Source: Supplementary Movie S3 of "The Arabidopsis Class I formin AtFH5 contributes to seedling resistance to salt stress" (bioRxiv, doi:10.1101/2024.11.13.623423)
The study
The authors tag AtFH5, a transmembrane Class I formin (a protein that organizes actin), with GFP. They examine which tissues and cell compartments contain it, and test the role of AtFH5 in seedlings under salt stress.

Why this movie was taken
It is part of the work on where AtFH5 sits within the cell. It is a confocal time lapse of an epidermal pavement cell in a Nicotiana benthamiana leaf, transiently expressing two proteins and imaged 48 h after infiltration with Agrobacterium. AtFH5-GFP, driven by a constitutive ubiquitin promoter, is shown in green; ST-RFP (red fluorescent protein-labelled sialyltransferase), a marker of the Golgi apparatus, is shown in magenta (colours inferred from the fluorophores). No drug or stress treatment is mentioned. There is one merged panel. Circles were added by the authors; the caption does not explain them. The printed clock runs from 00:00 to 02:27, presumably min:s. Scale bar 10 µm.

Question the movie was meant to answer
How are the AtFH5-GFP and Golgi marker signals positioned relative to each other, and does this change over time?

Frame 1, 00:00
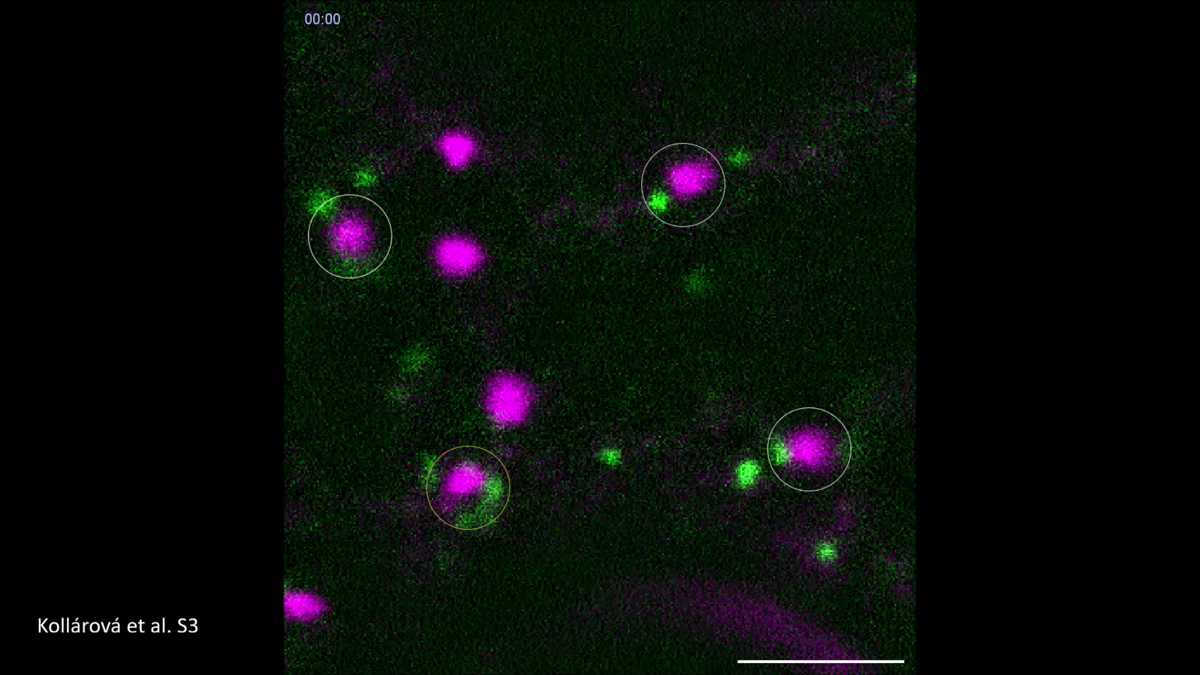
In this leaf epidermal cell, AtFH5-GFP sits on small compartments that are mostly distinct from the Golgi bodies, though several lie right against one. Plant Golgi is scattered as many separate stacks, which in other studies travel along actin with myosin motors in a thin layer of cytoplasm pressed against the wall by the vacuole. ST-RFP marks them, mainly toward the trans side, where cargo leaves for the trans-Golgi network (TGN). AtFH5, a membrane-spanning formin, should be made at the ER and pass through the Golgi; its cytosolic domains can nucleate actin, so its location suggests which membranes could organize filaments.

About eight strong ST-RFP bodies are visible. In the circled examples, AtFH5 puncta abut the Golgi on one side or, in one case, partly wrap around it with slight overlap. Other Golgi bodies have no obvious AtFH5 partner, and some puncta stand alone. The Golgi bodies measure about 2-2.5 µm across at half-maximum and the AtFH5 puncta 1-1.5 µm; the former is larger than a typical stack, so blur may exaggerate contact.

The adjacent puncta could be TGN, endosomes or post-Golgi vesicles, or chance neighbours in crowded cytoplasm. One frame cannot decide: pairs that travel together would favour physical association, while pairs that separate would suggest transient contact. Constitutive expression may also add extra AtFH5 compartments.

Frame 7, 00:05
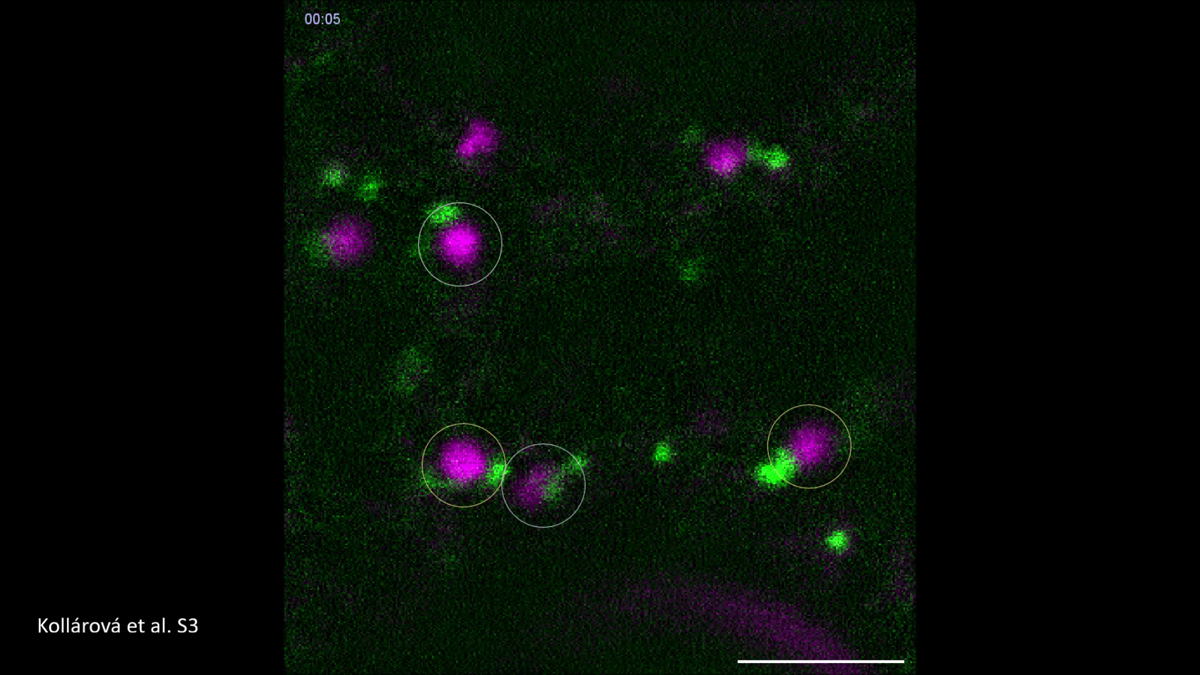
The Golgi bodies and AtFH5 compartments are moving on separate but sometimes matching paths, so contact between them forms, lasts or is lost within 5 s. One Golgi body that had no partner now has an AtFH5 punctum against its edge. Another has barely moved, kept its adjoining AtFH5 signal, and been joined by a free punctum that travelled about 1.4 µm to meet it. A third shifted about 2.4 µm and no longer touches the punctum it abutted, but AtFH5 now lies on its other side, probably the nearby punctum keeping pace with it.

This mix fits a mobile TGN or endosomal population that repeatedly docks with Golgi, better than a fixed part of the stack. Encounters along shared actin tracks, or overlap in depth, could look the same. The two lower Golgi bodies have rearranged by too much to match confidently between these samples, and one body has left the optical section or field.

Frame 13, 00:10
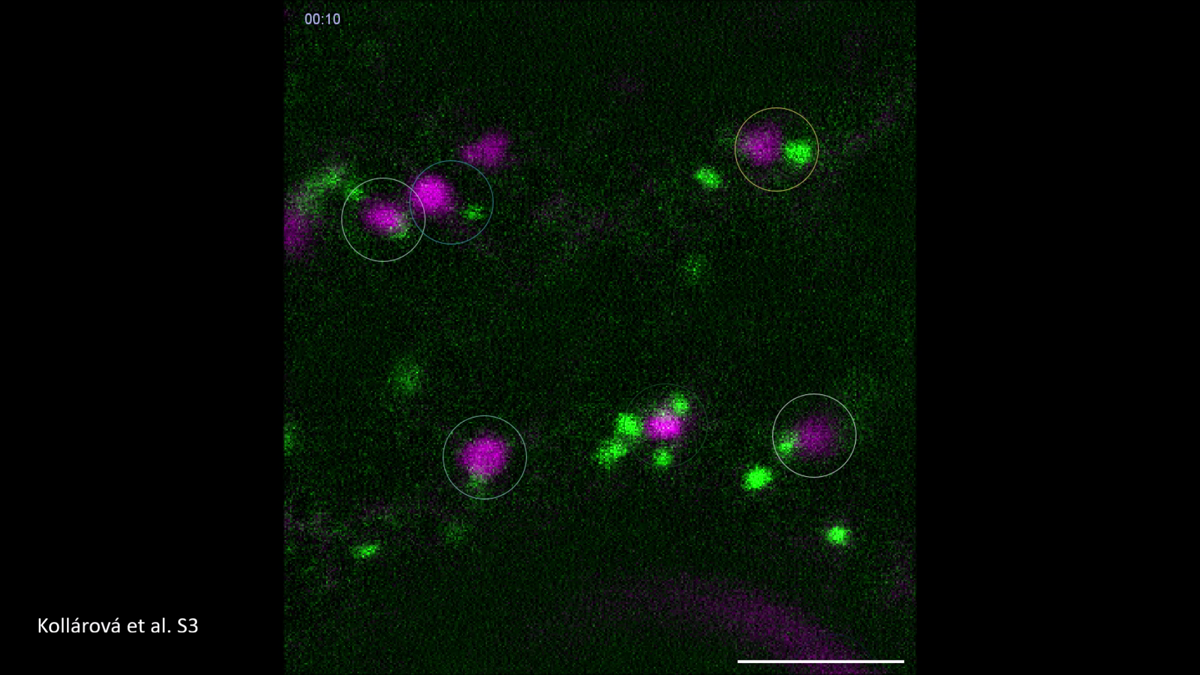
AtFH5 compartments can travel with a Golgi body, stay put while Golgi move, or separate from one, so the association is real in places but not obligatory. The clearest co-travel is the pair at the upper right: the Golgi moved about 2.4 µm and its AtFH5 punctum about 1.4 µm the same way, ending up closer together. That favours a tether or shared transport over chance. At the lower right, the paired puncta have split while the Golgi barely moved: a dim one remains against it and the bright one now lies clear, as expected if a TGN-like compartment detached or only part of the signal was bound.

Near the centre, a Golgi body is now surrounded by three or four puncta. One sits almost exactly where a lone punctum was, so the Golgi probably arrived beside it; its origin is uncertain. Two other lone puncta hardly moved, suggesting a Golgi-independent AtFH5 pool. The crowded upper-left Golgi cannot be matched confidently across 5 s.

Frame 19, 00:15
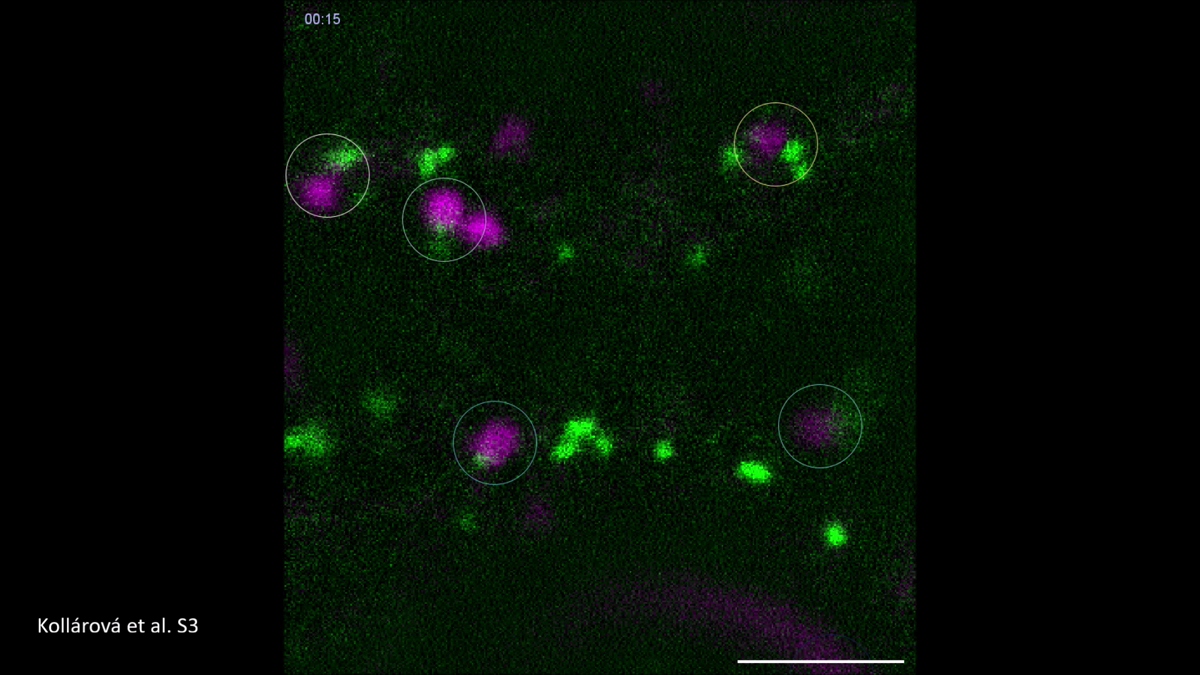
The central Golgi body has left its AtFH5 neighbours, so that cluster was at least partly a passing encounter. No comparable ST-RFP body remains there; it moved away or left the optical section. The punctum below it stayed within about 0.5 µm, while the others now form a cluster that probably shifted some 3 µm toward the lower-left Golgi. AtFH5 compartments can therefore persist and move without a Golgi attached, as expected of independent TGN or endosomal carriers.

Other contacts hold. The lower-left Golgi moved about 1 µm and its dim AtFH5 patch went with it, now overlapping the edge. The upper-right pair stayed joined, and a lone punctum, probably the one nearby before, travelled about 2 µm to the Golgi's opposite side. At the lower right, the left-hand AtFH5 signal is gone and a diffuse one lies on the right, through exchange, rotation or a focus change; the two bright free puncta hardly moved. The upper-left Golgi rearranged too much to match.

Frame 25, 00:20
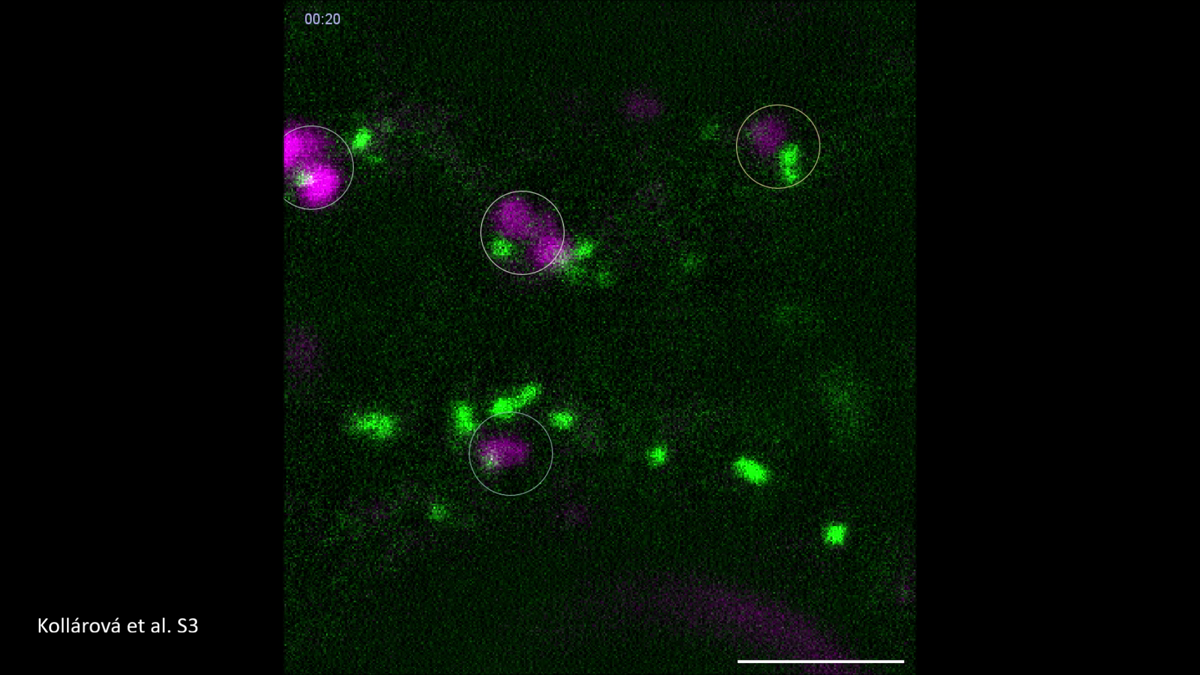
The lower-left Golgi body keeps one AtFH5 compartment while gaining new neighbours, so lasting and passing contacts occur on the same organelle. It moved about 0.8 µm and its dim AtFH5 patch stayed on the same edge, now for a third sample. Bright puncta now line its opposite side; probably the nearby cluster moved over and spread out. These could be two states of one TGN-like population, attached and free, or different compartments.

At the far left, two Golgi bodies brighter than any seen 5 s earlier now touch, with AtFH5 overlapping one of them. Resident bodies are dimming as ST-RFP bleaches, so at least one of these probably came in from outside the imaged plane.

To their right, two adjoining Golgi bodies probably shifted about 4 µm together, with AtFH5 still beneath one of them, and the other reached a nearly stationary lone punctum. That would suit motor-driven transport, but other matches are possible.

The upper-right pair persists, though the punctum opposite has left. The lower-right Golgi has gone, possibly out of focus, leaving diffuse AtFH5 nearby. The two bright free puncta there remain still, so bulk streaming is not carrying everything.

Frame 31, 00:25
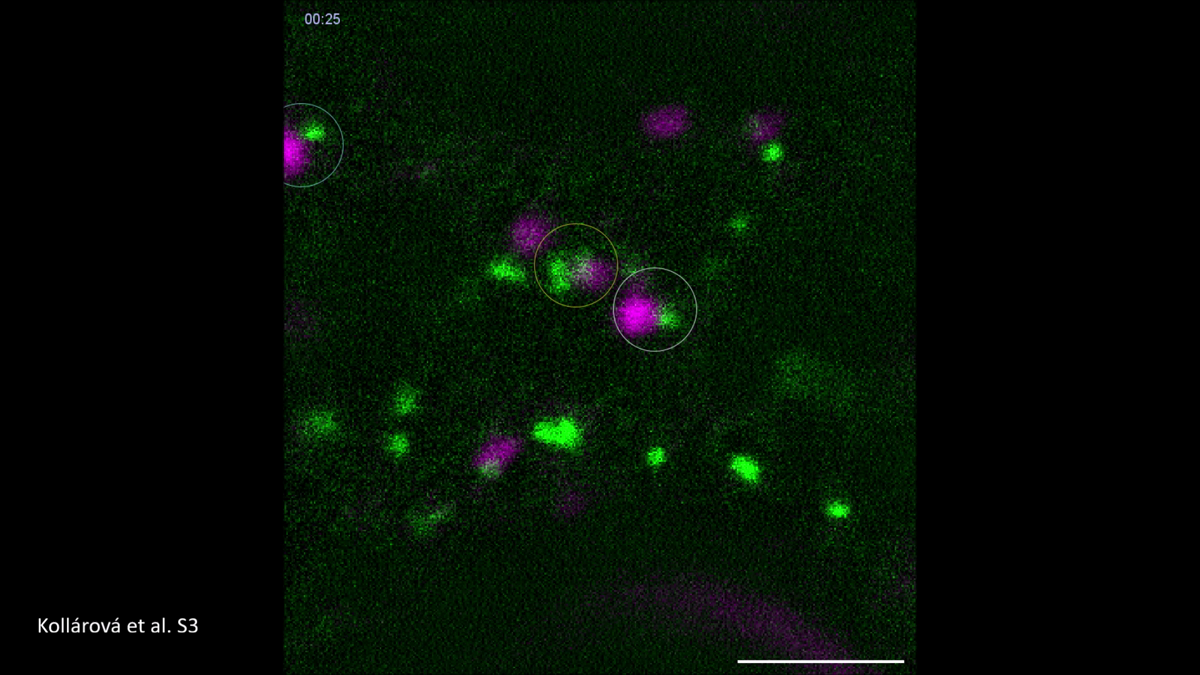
Golgi bodies and AtFH5 compartments keep travelling in pairs here, while free AtFH5 compartments regroup separately. In the central group, the upper Golgi body and the AtFH5 punctum beneath it both moved about 1.4 µm, but on headings roughly 45 degrees apart, and their centres drifted from about 2.2 to 2.8 µm. A loose tether or a shared area of transport would allow this; it is weaker evidence than a parallel run. Its neighbour probably moved 2.5-3 µm, and AtFH5 now lies on its opposite side, so it may have passed or exchanged its partner. A bright Golgi body has appeared beside them with AtFH5 on its far edge, but its origin cannot be traced across 5 s.

The lower-left Golgi body hardly moved and kept its dim AtFH5 patch for a fourth sample, whereas the bright puncta lining its other side dispersed or clustered about a micrometre or more from its edge. Those were therefore passing neighbours, while the patch looks like a stable, perhaps TGN, association. The upper-right pair also persists.

Of the free puncta at the lower right, two stayed nearly still and one moved about 1.4 µm, consistent with individual transport rather than bulk flow.

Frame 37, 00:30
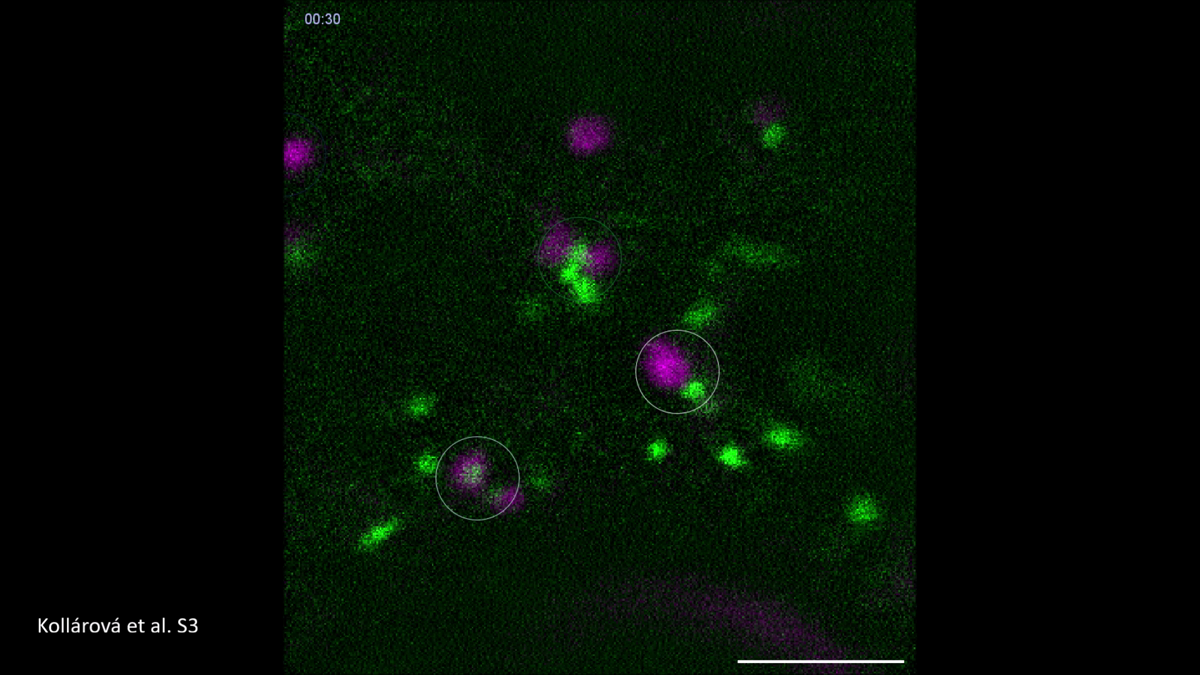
The brightest Golgi body is carrying its AtFH5 compartment along, the strongest sign yet that some of these pairs are physically linked. The Golgi travelled about 3.5 µm and the punctum about 4.5 µm, staying in contact while the punctum swung partly around the edge. An average near 0.7 µm/s fits actin-myosin transport, though matching across 5 s is still inferred. The upper-right pair also shifted together by about 1 µm.

Association remains optional: a Golgi body at the left margin hardly moved but lost its AtFH5 punctum, and the upper one, probably displaced 4-5 µm, still has no partner. In the central group, two Golgi bodies drew closer and AtFH5 now lies between and below them, perhaps as merged neighbours or shared compartments.

At the lower left, AtFH5 overlaps the middle of one Golgi body. This could be the persistent patch seen face-on, but a second Golgi body now lies beside it, so identity is uncertain. The large free cluster there is gone, having dispersed or left focus.

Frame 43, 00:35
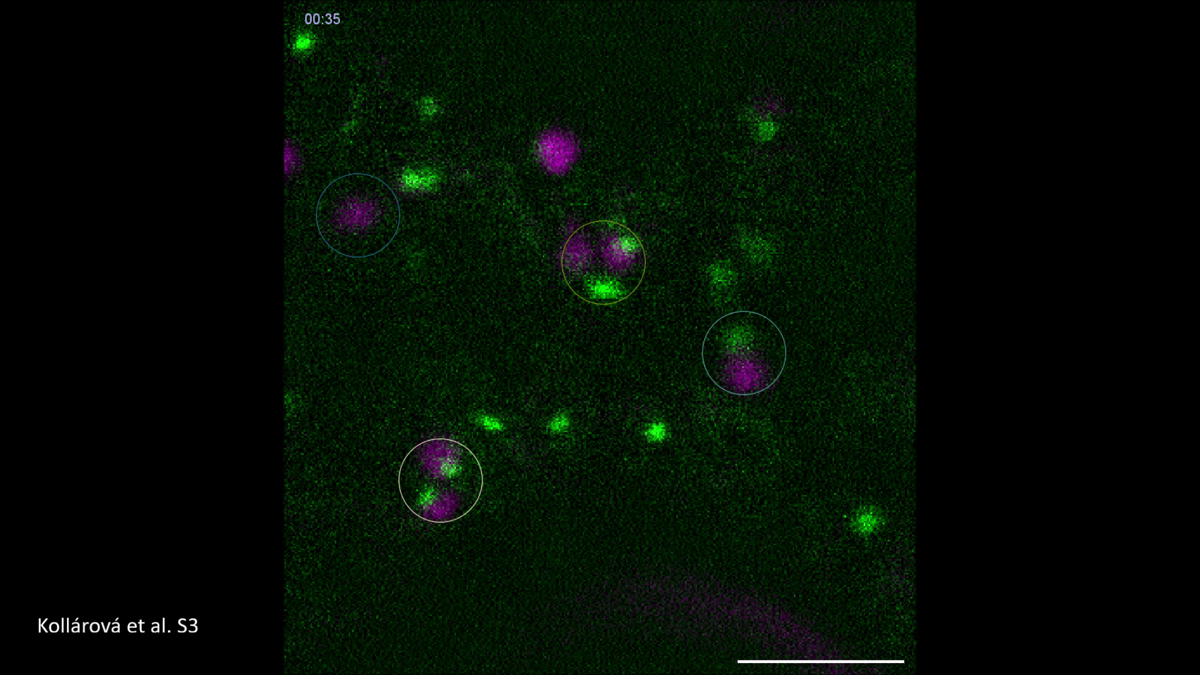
Golgi bodies and AtFH5 compartments are moving as loose groups here, and contact can persist while partners or positions change. In the central group, both Golgi bodies and the large AtFH5 compartment below them shifted 1.2-1.5 µm the same way, supporting shared transport. The AtFH5 between the two is gone, and a punctum now overlaps the right-hand body's far edge, through repositioning or exchange.

The Golgi body that seemed to carry its punctum may have moved another 4.8 µm, but the body found there has only half the ST-RFP, more than bleaching removes in 5 s, so it left focus or is a different stack. A dim, diffuse AtFH5 compartment touches its opposite side, perhaps the free one that lay nearby. The earlier pairing is therefore not shown to have survived the run.

At the lower left, each of two Golgi bodies has AtFH5 at the edge facing the other. If one is the earlier body, its patch was probably seen face-on before.

The upper-right pair persists, while the upper Golgi body and a circled one at the far left have no AtFH5, so association is still optional. Three free puncta now lie roughly in line, perhaps on a shared track, though their origins are uncertain.

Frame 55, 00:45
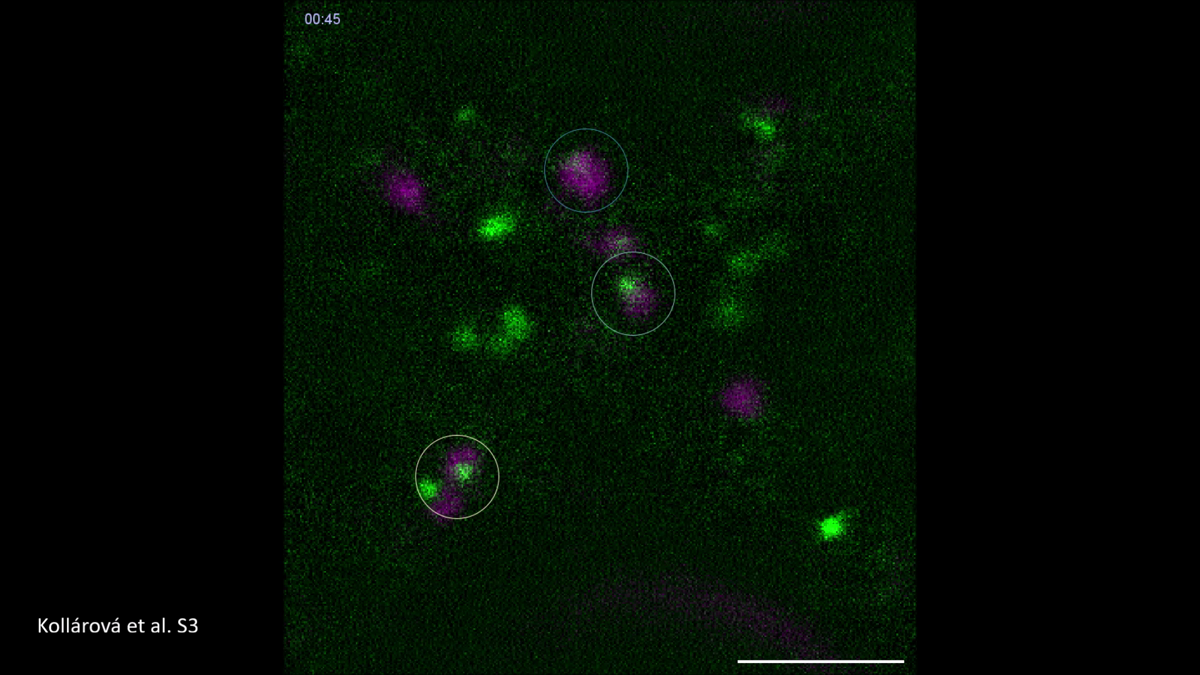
An AtFH5-Golgi contact has come apart, so some of these contacts are brief. In the pair circled at the right at 00:35, a dim AtFH5 compartment moved about 1.7 µm one way and its Golgi body about 1.4 µm the other, taking their centres from about 2.3 µm to 3.8 µm by 00:40 and 5.3 µm by 00:45. A TGN-like compartment becoming independent would look like this, but the contact was seen in only one sample and its AtFH5 looked out of focus, so a chance crossing at different depths fits at least as well. The dimmer pair above it remains in contact.

The lower-left Golgi bodies each still have an AtFH5 neighbour, making these the steadier associations. In the centre, the large AtFH5 compartment no longer lies below the two Golgi bodies, weakening the case for shared transport; AtFH5 also switched sides on the lower body, through rotation, repositioning or exchange. The previously unpartnered upper Golgi body now overlaps faint AtFH5, possibly in depth.

The free row moved nearer the centre as a slanting file at 00:40, then gave way to a cluster. This fits a Golgi-independent AtFH5 pool, moving individually rather than by uniform streaming.

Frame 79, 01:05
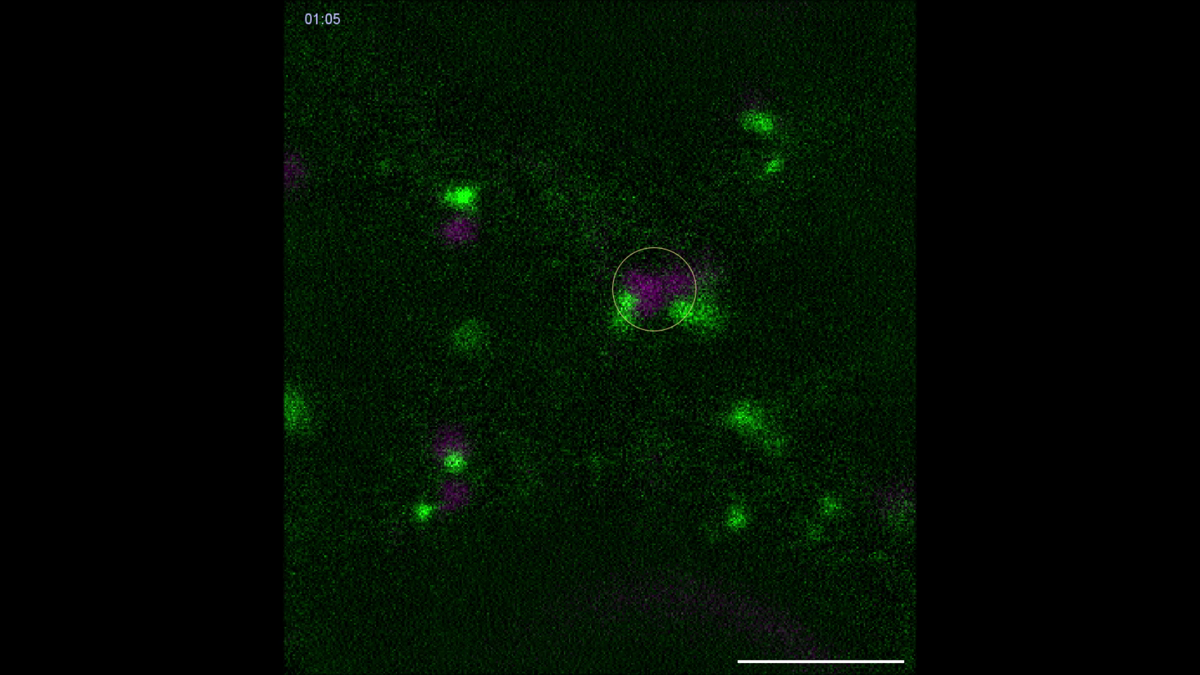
The upper Golgi body seems to have kept an AtFH5 compartment through a long run, the best case yet for a physical tether. It travelled about 8 µm in 20 s, over 5 µm of it in one 5-s step. About 1 µm/s fits motor-driven transport on actin. The AtFH5 punctum stayed at its rim but changed sides, which suggests a mobile TGN-like compartment or a turning stack. The faint overlap I had put down to depth was therefore probably a real contact. Partner exchange remains possible, because free puncta crowded in along the way.

The Golgi body ended beside another, with AtFH5 on both flanks, probably a gathering of separate pairs. The upper-left Golgi body, unpartnered before, met a bright punctum and is now about 2 µm from it, barely touching.

The lower-left bodies moved only about 1 µm and keep their neighbours, so lasting association does not require travel. Free puncta briefly lined up below the central group, perhaps along a shared actin track.

